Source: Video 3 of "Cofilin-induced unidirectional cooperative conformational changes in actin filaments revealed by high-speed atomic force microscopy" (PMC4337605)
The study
The authors use high-speed atomic force microscopy (HS-AFM) to image purified actin filaments in buffer and ask how the actin-binding and severing protein cofilin binds along them and affects their structure. There are no cells and no fluorescence.

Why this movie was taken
To follow one cofilin cluster over time on a filament of identifiable polarity. Rabbit skeletal actin filaments lie on a positively charged lipid bilayer on mica, in F buffer (pH 6.8) with 1 mM ADP, 0.1 mM ATP, 75 nM human cofilin 1 and 20 nM myosin II subfragment-1 (S1). S1 binds transiently; its tilt reveals the pointed and barbed ends. Colour shows height, Z-scale 0-12 nm; the double helix gives a row of peaks. Single panel. Added arrowheads: white, cofilin cluster; yellow, bound S1; magenta, S1 whose binding angle could not be determined. Imaged at 2 frames/s (0.5 s per frame), 200 frames; playback stated as 5 frames/s. No clock or scale bar is visible in the two frames checked; the polarity is given only in a figure.

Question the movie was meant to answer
Does the extent of a cofilin cluster change over time, and if so, how relative to the filament's polarity?

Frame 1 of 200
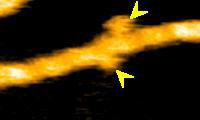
The system is a purified actin filament, a two-stranded helix of polar subunits with a fast-growing barbed end and a slower pointed end. Its strand crossovers give the row of height peaks. In solution are cofilin, which in other work prefers ADP-actin, binds between neighbouring subunits along a strand and does so cooperatively, and myosin S1, which binds actin at a tilt. With bound nucleotide-free or ADP, S1 holds tightly; ATP releases it, so the ATP here should keep its visits short and leave sites open for cofilin. Known cofilin-decorated stretches are thicker and overtwisted, so a cluster should appear as taller peaks with closer spacing. The experiment asks whether such a cluster changes length, and at which of its two edges, pointed-side or barbed-side.

At the start, the filament is continuous and carries two S1 molecules, the marked protrusions on opposite sides near its middle. Their tilt can report polarity, but I would not assign the ends from this frame alone. No cofilin cluster is marked. The peaks nearest both ends of the visible segment stand taller than those between; this could reflect early cofilin binding, S1 lying on top, or uneven contact with the bilayer, and later frames should help to separate these.

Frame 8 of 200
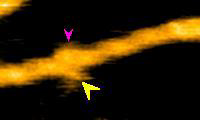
Myosin S1 is cycling on and off the filament within seconds, while the actin shows no clear cofilin cluster. Over these 3.5 s, one of the two original S1 molecules leaves within the first half-second. The other is still visible at about 2 s, then gives way to broken streaks beside the filament, probably a mobile or detaching head caught only on some scan lines. New S1 binds elsewhere, including briefly near both ends of the segment. One site empties and is occupied again 0.5 s later, which could be rebinding or a head the tip briefly missed. This short occupancy fits ATP-driven release, and S1 on the lower edge leans toward the same filament end each time, as expected on a polar track.

The tall end peaks persist while S1 comes and goes, so passing S1 does not explain them. They do not spread, and by the last frame the filament's peaks are all lower, so I would not read that fall as cofilin loss.

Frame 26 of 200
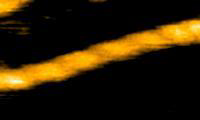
Myosin S1 keeps revisiting one stretch of the actin over these 9 s, and still no distinct cofilin cluster has formed along the middle of the filament. The lower-edge site near the middle is occupied, empties, and is occupied again at least four times up to about 9.5 s, each stay lasting between 0.5 and 1.5 s, then is bare from 10 s. These are separate short visits rather than one long stay, as expected when ATP keeps releasing the head; the repeated use may reflect a well-exposed face of the helix. S1 there leans toward the same filament end each time, so the polarity readout is consistent. Other heads visit the upper edge and the actin near the upper-right end for about 1 s each.

By 12.5 s the filament is bare and its strand crossovers stand out, fairly evenly spaced along the middle as expected of undecorated actin. The end peaks regained height within a frame of their earlier fall, so that fall was not cofilin loss. Toward the upper-right end the last interval is only about four-fifths of the others and its peak stays tall, which could be cofilin-overtwisted helix, but the field cuts off there.

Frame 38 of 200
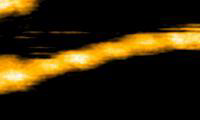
One helical peak of the actin, between the middle and the lower-left end peak, has become distinctly taller, the first candidate for cofilin binding away from the ends. Before this it matched its neighbours. It stands out at 16 s with no S1 on it; a head docks beside it only at 16.5 s, and the peak is still tall after that head has gone, so S1 does not explain it. The spacing to the next peak toward the lower-left end also becomes shorter, roughly four-fifths of the intervals nearby. That is the overtwist known for cofilin-decorated actin, so a small cluster is probably nucleating here, though no cofilin cluster is marked yet. Other peaks are also higher at the end, so part of the final height is probably not cofilin.

S1 meanwhile makes brief visits along the lower edge. The head at this site is present at 14 and 14.5 s, absent for the next 1.5 s and back for one frame, leaning toward the same filament end as before. The polarity reference therefore lies right beside the candidate cluster.

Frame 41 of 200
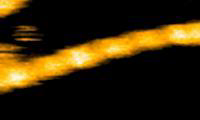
The candidate cofilin site persists on the actin without spreading. Over these 1.5 s its helical peak remains taller than both neighbours in every frame, even as the heights along the filament dip and recover. The interval toward the lower-left end peak is still about three-quarters of most others nearby. Height and short spacing lasting together, with no S1 clearly bound there, strengthen the case for a small cofilin-bound, overtwisted stretch over a local bump or a passing head. Neither neighbouring peak gains lasting height; the next one toward the upper-right end brightens only in the last frame, too briefly to call growth. The likely cluster therefore still spans about one peak, and its two edges cannot yet be compared.

The filament between this site and the upper-right end shifts sideways and straightens slightly, as expected of a flexible polymer loosely held on the bilayer. Intermittent material near the lower-left end is probably mobile protein, perhaps S1, but gives no polarity reading.

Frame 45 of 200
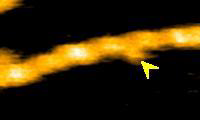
Myosin S1 makes two visits of different length, while the candidate cofilin site keeps its height without spreading. One head docks on the lower edge, between the middle and the upper-right end, and stays in place for at least 1 s. It leans toward the upper-right end. In known S1-decorated actin the outer end of the head slants toward the barbed end, so the upper-right end is probably barbed and the lower-left end pointed.

A second S1 touches the candidate site about 0.5 s before the end and is gone by the next frame. Its smeared outline suggests movement during the scan, so it gives no polarity reading, and the extra height it adds is not cluster growth. Once it leaves, the same single peak stands tall, and the interval on its lower-left side is still short. The neighbouring upper-right peak falls back after its brief brightening, so neither edge has visibly advanced.

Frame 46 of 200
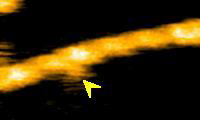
Myosin S1 turns over within one 0.5 s frame, and its polarity signal now comes from beside the candidate cofilin site. The head that had held the lower edge near the filament's middle is gone, apart from a thin ledge that may be its last trace as it left. Another head has bound on the lower edge next to the tall candidate peak, on its lower-left side. It leans toward the upper-right end, as the departed head did, which supports that end being barbed. The streaks beneath it suggest that the head swings, or binds or detaches, during the scan.

The candidate cofilin cluster shows no growth. Its one peak stays tall, and the interval on its lower-left side is still shortest. The lower-left neighbour looks slightly higher, but the adjoining S1 could explain that. The upper-right end peak broadens as the filament shifts sideways there, which in a single frame does not show cofilin binding.

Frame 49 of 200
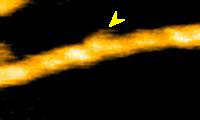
Myosin S1 now gives the polarity signal from the other flank of the actin. The head beside the candidate site is gone within 0.5 s, and a streaked, probably mobile one appears below the filament near its upper-right end. That too is gone by the next frame, leaving the filament bare of marked S1. After another 0.5 s a head binds the upper edge just past the tall peak, its outer end leaning toward the upper-right end. Heads on opposite flanks leaning the same way is the known arrowhead arrangement, and further supports that end being barbed.

The candidate cofilin site neither grows nor disappears, still one tall peak about 8 s after it first stood out. The interval on its lower-left, probably pointed-end, side stays shortest even on the bare filament, so adjoining S1 does not cause it. The interval on its barbed-facing side keeps the spacing of bare actin, so any overtwist at this small site is one-sided. The lower-left neighbour dips, then recovers without S1 beside it, remaining well below the tall peak; this is too variable to call cofilin spreading.

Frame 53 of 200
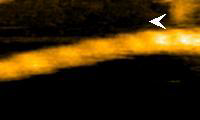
A cofilin cluster comes into view and is marked near the actin filament's upper-right, probably barbed, end. Its two helical peaks stand tallest, about two-thirds to three-quarters as far apart as most peaks to their lower-left, as expected of cofilin-thickened, overtwisted actin. It did not form in this half-second: the field jumps abruptly, with the neighbouring filament gone from one side and new material present on the other. The filament's shape and peak pattern match best if everything moved a little over one peak interval toward the lower-left. The marked pair was therefore probably out of view before, and its barbed side still runs out of view.

On this match the tall end peak of the earlier frames is the peak just ahead of the marked pair, on its pointed side, and the early candidate is still present near the lower-left end. Both read much lower than before, but they fall together and bare actin reads lower too. A change in imaging, perhaps across a pause in recording, explains this more simply than cofilin leaving two separate sites at once. S1 leaves the upper flank within 0.5 s; later streaks give no polarity reading.

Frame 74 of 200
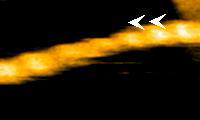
The actin just ahead of the cofilin cluster overtwists on its lower-left, probably pointed, side, before any new tall peak appears there. The peak next to the tall pair gains its own cluster marker at 0.5 s, but it is probably the end peak that was already tall before the view jumped, so the marker alone does not show growth. It stands about half as high above bare actin as the pair, so cofilin probably decorates it only partly. The interval on its pointed side, close to the bare spacing at first, shortens to about three-quarters of it by about 6 s. The peak beyond that interval does not rise. Bound cofilin therefore probably twists the adjoining helix ahead of filling it, or a few molecules twist it without adding visible height.

The early candidate persists near the lower-left end, unmarked. Its neighbour on the pointed side, at the very edge of view, becomes tall at about 8 s and stays so, while the actin on its barbed-facing side keeps its low peaks and long spacing. S1 visits that end at 3.5 and 4 s and leaves before this lasting rise, so S1 does not explain it. Another head touches the lower flank beside the cluster at 4.5 s for one frame, its angle unreadable. The main cluster's opposite edge is out of view.

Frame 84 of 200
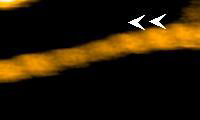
The cofilin cluster holds its extent and does not advance over these 5 s. Its pointed-side peak loses definition at 1.5 s, when streaks along both sides suggest local filament motion or passing protein. It recovers within another second and comes closer to the adjoining tall peak at 4 s. This return to the same position favours a retained stretch of bound cofilin over repeated loss and regrowth, although exchange of individual molecules would not be resolved. The interval ahead of it stays short, but the next peak toward the probable pointed end gains no lasting height. The helix there is overtwisted while cofilin is still sparse or absent.

All the actin peaks are lower at the end, bare and decorated alike, so I would not read this as cofilin release.

One S1 touches the lower flank beside the cluster's edge at 3 s for a single frame, and another visits the upper flank near the middle at 4 s and is gone 1 s later. Neither angle can be read, so they add no polarity evidence. The unmarked tall peak near the lower-left end persists, and its pointed-side neighbour stays tall.

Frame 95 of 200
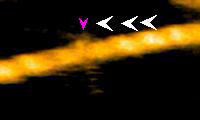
The cofilin cluster fills in its pointed-side peak, while the actin ahead stays overtwisted but low. That peak, long about half as high as the tall pair, comes close to them at 2.5 s and again at 4.5 s. An S1 docks beside it at 2 s and is gone 0.5 s later, yet the height remains, so cofilin probably now decorates this stretch more fully. This follows the overtwisting of the next interval by roughly 14 s.

The next peak toward the probable pointed end gains a marker at 0.5 s, but I cannot confirm a new step. It is barely above bare actin, no higher than before its marker, and only its spacing to the cluster is short, about the same as within the cluster. That fits a twist imposed on neighbouring actin before cofilin fills it, or very sparse cofilin at the edge. The general dip at 3.5 s reverses, so it is not release.

A second S1 sits just ahead of this edge at the end. Neither S1 shows a readable tilt, and the opposite edge remains out of view.

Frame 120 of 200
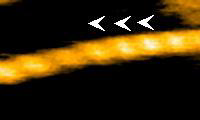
The cofilin cluster gains a new peak toward the probable pointed end, and the overtwist moves one interval further ahead of it. The weak edge peak rises briefly near 2 s, sinks again by 4 s, then stands out by 6 s and is still recognisable, though variable, through 12.5 s. Its spacing to the cluster had already been short for some 20 s, so cofilin has probably now filled a stretch that was twisted beforehand. It stays lower than the older peaks. At about 7 s the interval in front of it also shortens, from close to the bare spacing to about four-fifths of it, although the next actin peak ahead remains low. Twist again leads and height follows.

S1 docks repeatedly on the actin just ahead of this edge: on both flanks at 3 s, on the upper flank at two places at 4 s, and singly on the upper flank at 6.5 and 9.5 s. Most stays last one frame, and none lies on the new peak to add its height. The clearer heads lean toward the upper-right end, supporting the assignment of that end as barbed. The cluster's barbed-side edge remains out of view, so lack of growth there cannot be concluded.

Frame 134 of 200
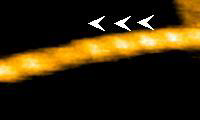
The cofilin cluster fills in at its leading edge rather than gaining another peak over these 7 s. Its newest peak, on the probable pointed side, is diffuse and low for the first 2.5 s, then sharpens and by the end comes closer to its older neighbour in height. No S1 is clearly bound there to add height, so cofilin is probably becoming denser on this stretch of actin. Other peaks also sharpen at the end, so some of the rise may not be cofilin.

The next actin peak ahead stays low, but its interval to the cluster is still about four-fifths of the bare interval beyond it. Overtwist therefore reaches about one peak past the tall stretch, without visible cofilin height.

The filament slips slightly toward its lower-left end, carrying old and new peaks together; this is not growth. It brings part of another peak into view on the probable barbed side. That peak is lower than the tall pair but cut off, so it does not yet locate the opposite edge. With no readable S1, polarity rests on the earlier heads.

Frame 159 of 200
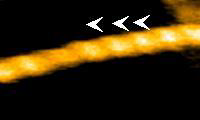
The cofilin cluster holds its gain but pauses at its probable pointed-side edge for these 12.5 s. Its newest peak rises and falls, yet keeps its place and its short spacing to the cluster. That fits cofilin retained on overtwisted actin, perhaps more loosely or sparsely at the edge, although the tip's varying contact could cause the same flicker. The next actin peak ahead stays low, but its interval to the cluster is only about three-quarters of the one beyond it. The overtwist therefore extends past the cofilin-thickened stretch and is held there without new height.

One S1 binds the lower flank just beside this edge at 0.5 s and stays until 2.5 s, one of the longest visits so far, then is gone by 3 s. Another touches the same place at 11.5 s for one frame. Both lean toward the upper-right end, again supporting that end as barbed. Their repeated docking fits actin that is still largely free of cofilin there, and the cluster did not advance during or after the long visit.

As the filament slips slightly, the peak on the barbed side comes further into view and looks tall and closely spaced. Cofilin probably extends there too, leaving the barbed-side edge out of view.

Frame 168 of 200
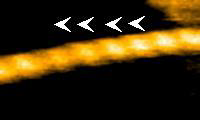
The cofilin cluster probably begins to fill another peak toward the probable pointed end. The peak just ahead of the old edge, diffuse at the start, gains a marker at 1.5 s and stays recognisable in place through 4.5 s. It had been barely above bare actin and roughly doubles that small excess, but it is still the lowest marked peak. Its interval to the cluster, about four-fifths of the bare interval on its other side, is no shorter than before. What changes now is height rather than twist: cofilin is probably starting to bind a stretch that was overtwisted well beforehand, sparsely so far. This comes nearly 30 s after the previous new peak became distinct, again a pause and then a step.

One S1 docks on the lower flank beside this edge at 1.5 s and is gone by 2 s. It leans toward the upper-right end, supporting that end as barbed, and the new peak outlasts it.

Cofilin's barbed-side edge remains out of view. The tall unmarked peak near the lower-left end persists across one long interval.

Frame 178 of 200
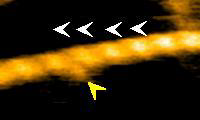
The cofilin cluster keeps its newest peak and adds no further one over these 5 s. This probable pointed-side peak stays in place in every frame and is clearest at 2.5 s. It remains low, but its interval to the cluster is still shorter than the one ahead. Retained overtwist with sparse cofilin is the likeliest reading.

S1 tests both flanks of this edge. A faint head touches the upper flank just ahead of it at 2.5 s and is gone in the next frame, too blurred for me to read its tilt. At 5 s another docks on the lower flank, between the two newest peaks, and leans toward the upper-right end, again supporting that end as barbed. In other work cofilin and myosin compete for actin, so a head docking here fits incomplete decoration.

The older of those two peaks is lower and more diffuse with this head bound, but one frame cannot show cofilin release. The barbed-side edge remains out of view.

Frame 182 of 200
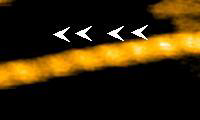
Myosin S1 detaches from the leading edge of the cofilin cluster, leaving the cluster's extent unchanged. The head on the lower flank, between the two newest peaks, stays for about 1 s, leaning toward the upper-right, probably barbed, end. It then breaks into streaks at the same site, as expected of a head swinging or letting go during the scan, and is gone by 1.5 s. A second protrusion, probably another S1, appears for one frame on the upper flank just ahead of the edge, too briefly to confirm polarity.

The older of the two newest peaks regains definition while S1 is still bound, so its earlier dip was not lasting cofilin release. The newest peak blurs as S1 leaves but is recognisable again at 2 s, and its interval to the cluster remains about three-quarters of the one ahead. The overtwist therefore outlasts the S1 visit, probably with cofilin still sparse there. The barbed-side edge remains out of view.

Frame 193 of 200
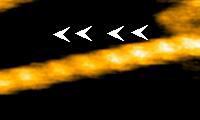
The cofilin cluster keeps its added peaks and stays paused for these 5.5 s. Its newest peak, on the probable pointed side, is clear at 1 to 2 s, fades at about 4.5 s and is distinct again at the end, always in much the same place. Its interval to the cluster is still about four-fifths of the one ahead, so the overtwist persists while cofilin there probably remains sparse. The older peaks sharpen and dim together, which is more likely varying tip contact than binding or release. No S1 docks with a readable tilt, so S1 is not propping up the edge and polarity rests on earlier heads.

The tall unmarked peak across the long interval shows its neighbour on the lower-left side again at the edge of view, only about two-thirds to three-quarters of that interval away. This is probably the early candidate site, now a small second cofilin cluster that has spread toward its pointed side, with bare actin still on its barbed-facing side. The outer peak is cut off here. The main cluster's barbed-side edge remains out of view.

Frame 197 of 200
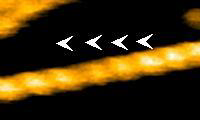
The cofilin cluster shows no convincing growth over these 2 s, although its markers now sit differently on the actin. At 1 s the filament and the material beside it shift together toward the upper-right, probably barbed, end, by about one peak interval. Its pattern survives the jump: the cluster's low newest peak, then the long interval, then the tall peak beyond. The leading marker now falls on that outlying tall peak. I would not count this as a further step, because the long interval still separates the two; marker placement alone cannot show that cofilin bridged it. A sudden rise of the newest peak is possible but fits the shared shift less well.

The shift brings the lower-left end fully into view. Three tall peaks now lie there, closer together than the long interval. They include the early candidate and, on its probable pointed side, the neighbour that was low when the candidate first appeared and is now just as tall. This second cofilin cluster has therefore probably extended toward the pointed end too. No S1 gives a readable tilt, and the main cluster's barbed-side edge remains out of view.

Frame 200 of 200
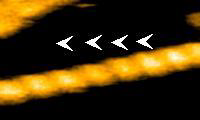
The cofilin cluster ends the movie with no new step that I can confirm. Its low leading peak stays low, but the long interval I used to separate it from the tall peak beyond no longer stands out: by the end the intervals on its two sides are nearly equal. That weakens my last argument against a bridge of cofilin. The span across both intervals is almost unchanged, however, so the low peak's apparent position has shifted without measurable net overtwist. A diffuse helix with sparse cofilin, or scan jitter, could produce this.

The tall peaks on the probable pointed side persist, consistent with a second cofilin cluster. No S1 gives a readable tilt.

Over the movie, the cofilin cluster probably filled in one partly decorated peak and added two more toward the probable pointed end, the last only weakly. Overtwist moved ahead of each new peak, with pauses between and no visible severing. The barbed-side edge of this cluster never came clearly into view, so it cannot show that growth was one-sided. The small second cluster, with both flanks in view for part of the time, also gained its tall neighbour on the pointed side.

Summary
Cofilin binds cooperatively along the polar actin helix, and in known structures it thickens and overtwists the filament. Taller, closer-spaced crossover peaks therefore report decoration here. Myosin S1 came and went, mostly within 0.5 to 2.5 s, probably released by ATP. Heads on both flanks leaned toward the upper-right end, so that end is probably barbed.

One unmarked peak became tall at 16 s, a probable small cofilin site. At 26 s the field jumped by a little over one peak interval and a marked cluster came into view near the barbed end; it had not just formed. The first peak ahead of its tall pair was probably already tall before the jump, and reached nearly full height at about 45 s. The actin ahead overtwisted by about 32 s, and its peak became lastingly tall at about 53 s. The next interval shortened at about 54 s, and its peak rose only weakly from 80.5 s. The filament slid and bent but did not visibly sever. By 99.5 s only this low peak separated the cluster from the tall peaks on its pointed side.

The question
The movie answers partly. The cluster's extent did change, with pauses and no lasting shrinkage. It filled one partly decorated peak and added two, the second weak. The overtwisted stretch lengthened by about two half-helices, and the span between the cluster's edge and the early outlying site shrank by about one sixth while spacing inside the cluster stayed constant. This growth was toward the probable pointed end. Polarity rests on S1 tilt (frames 45, 49, 103, 135 to 139 and 162), and growth on frames 53 to 74 and 84 to 120, with the weaker peak at 159 to 168.

The last peak is the least certain, because it stays low and its spacing had become nearly equal on both sides by frame 200. The first marked peak should not be counted as new growth. The cluster's barbed-side edge never came clearly into view, so these frames alone cannot show that its growth was one-sided.

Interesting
First, twist led height. Each new peak's interval to the cluster was short for more than 20 s before the peak rose. Later HS-AFM also finds shortened bare half-helices beside clusters, with 2 to 4 cofilins able to shorten one, though it took the pointed side from earlier work [PMC11296705]. Simulations put the altered actin at only 2 to 3 subunits beyond the pointed-side boundary [PMC7961102], far less than a half-helix. Sparse cofilin would look the same here, so I am moderately unsure. HS-AFM combined with single-molecule fluorescence of labelled cofilin could separate them.

Second, the edge paused for roughly 20 to 30 s between steps. One helical half-turn might be the cooperative unit, but peaks are also the unit I can resolve, so confidence is low. Dwell times from many clusters at several cofilin concentrations would test this.

Third, the early outlying site behaved as a second, smaller example. Its interval on the pointed side was short from about 16 s, and that neighbour became tall at about 34.5 s, at the edge of view, and was tall in full view at the end. On its barbed-facing side the interval stayed close to bare spacing until the last few frames. This hints that growth is polar. It is one case and tracking crosses two jumps, so isolated clusters with both edges in view are needed, and would show whether neighbouring clusters merge.

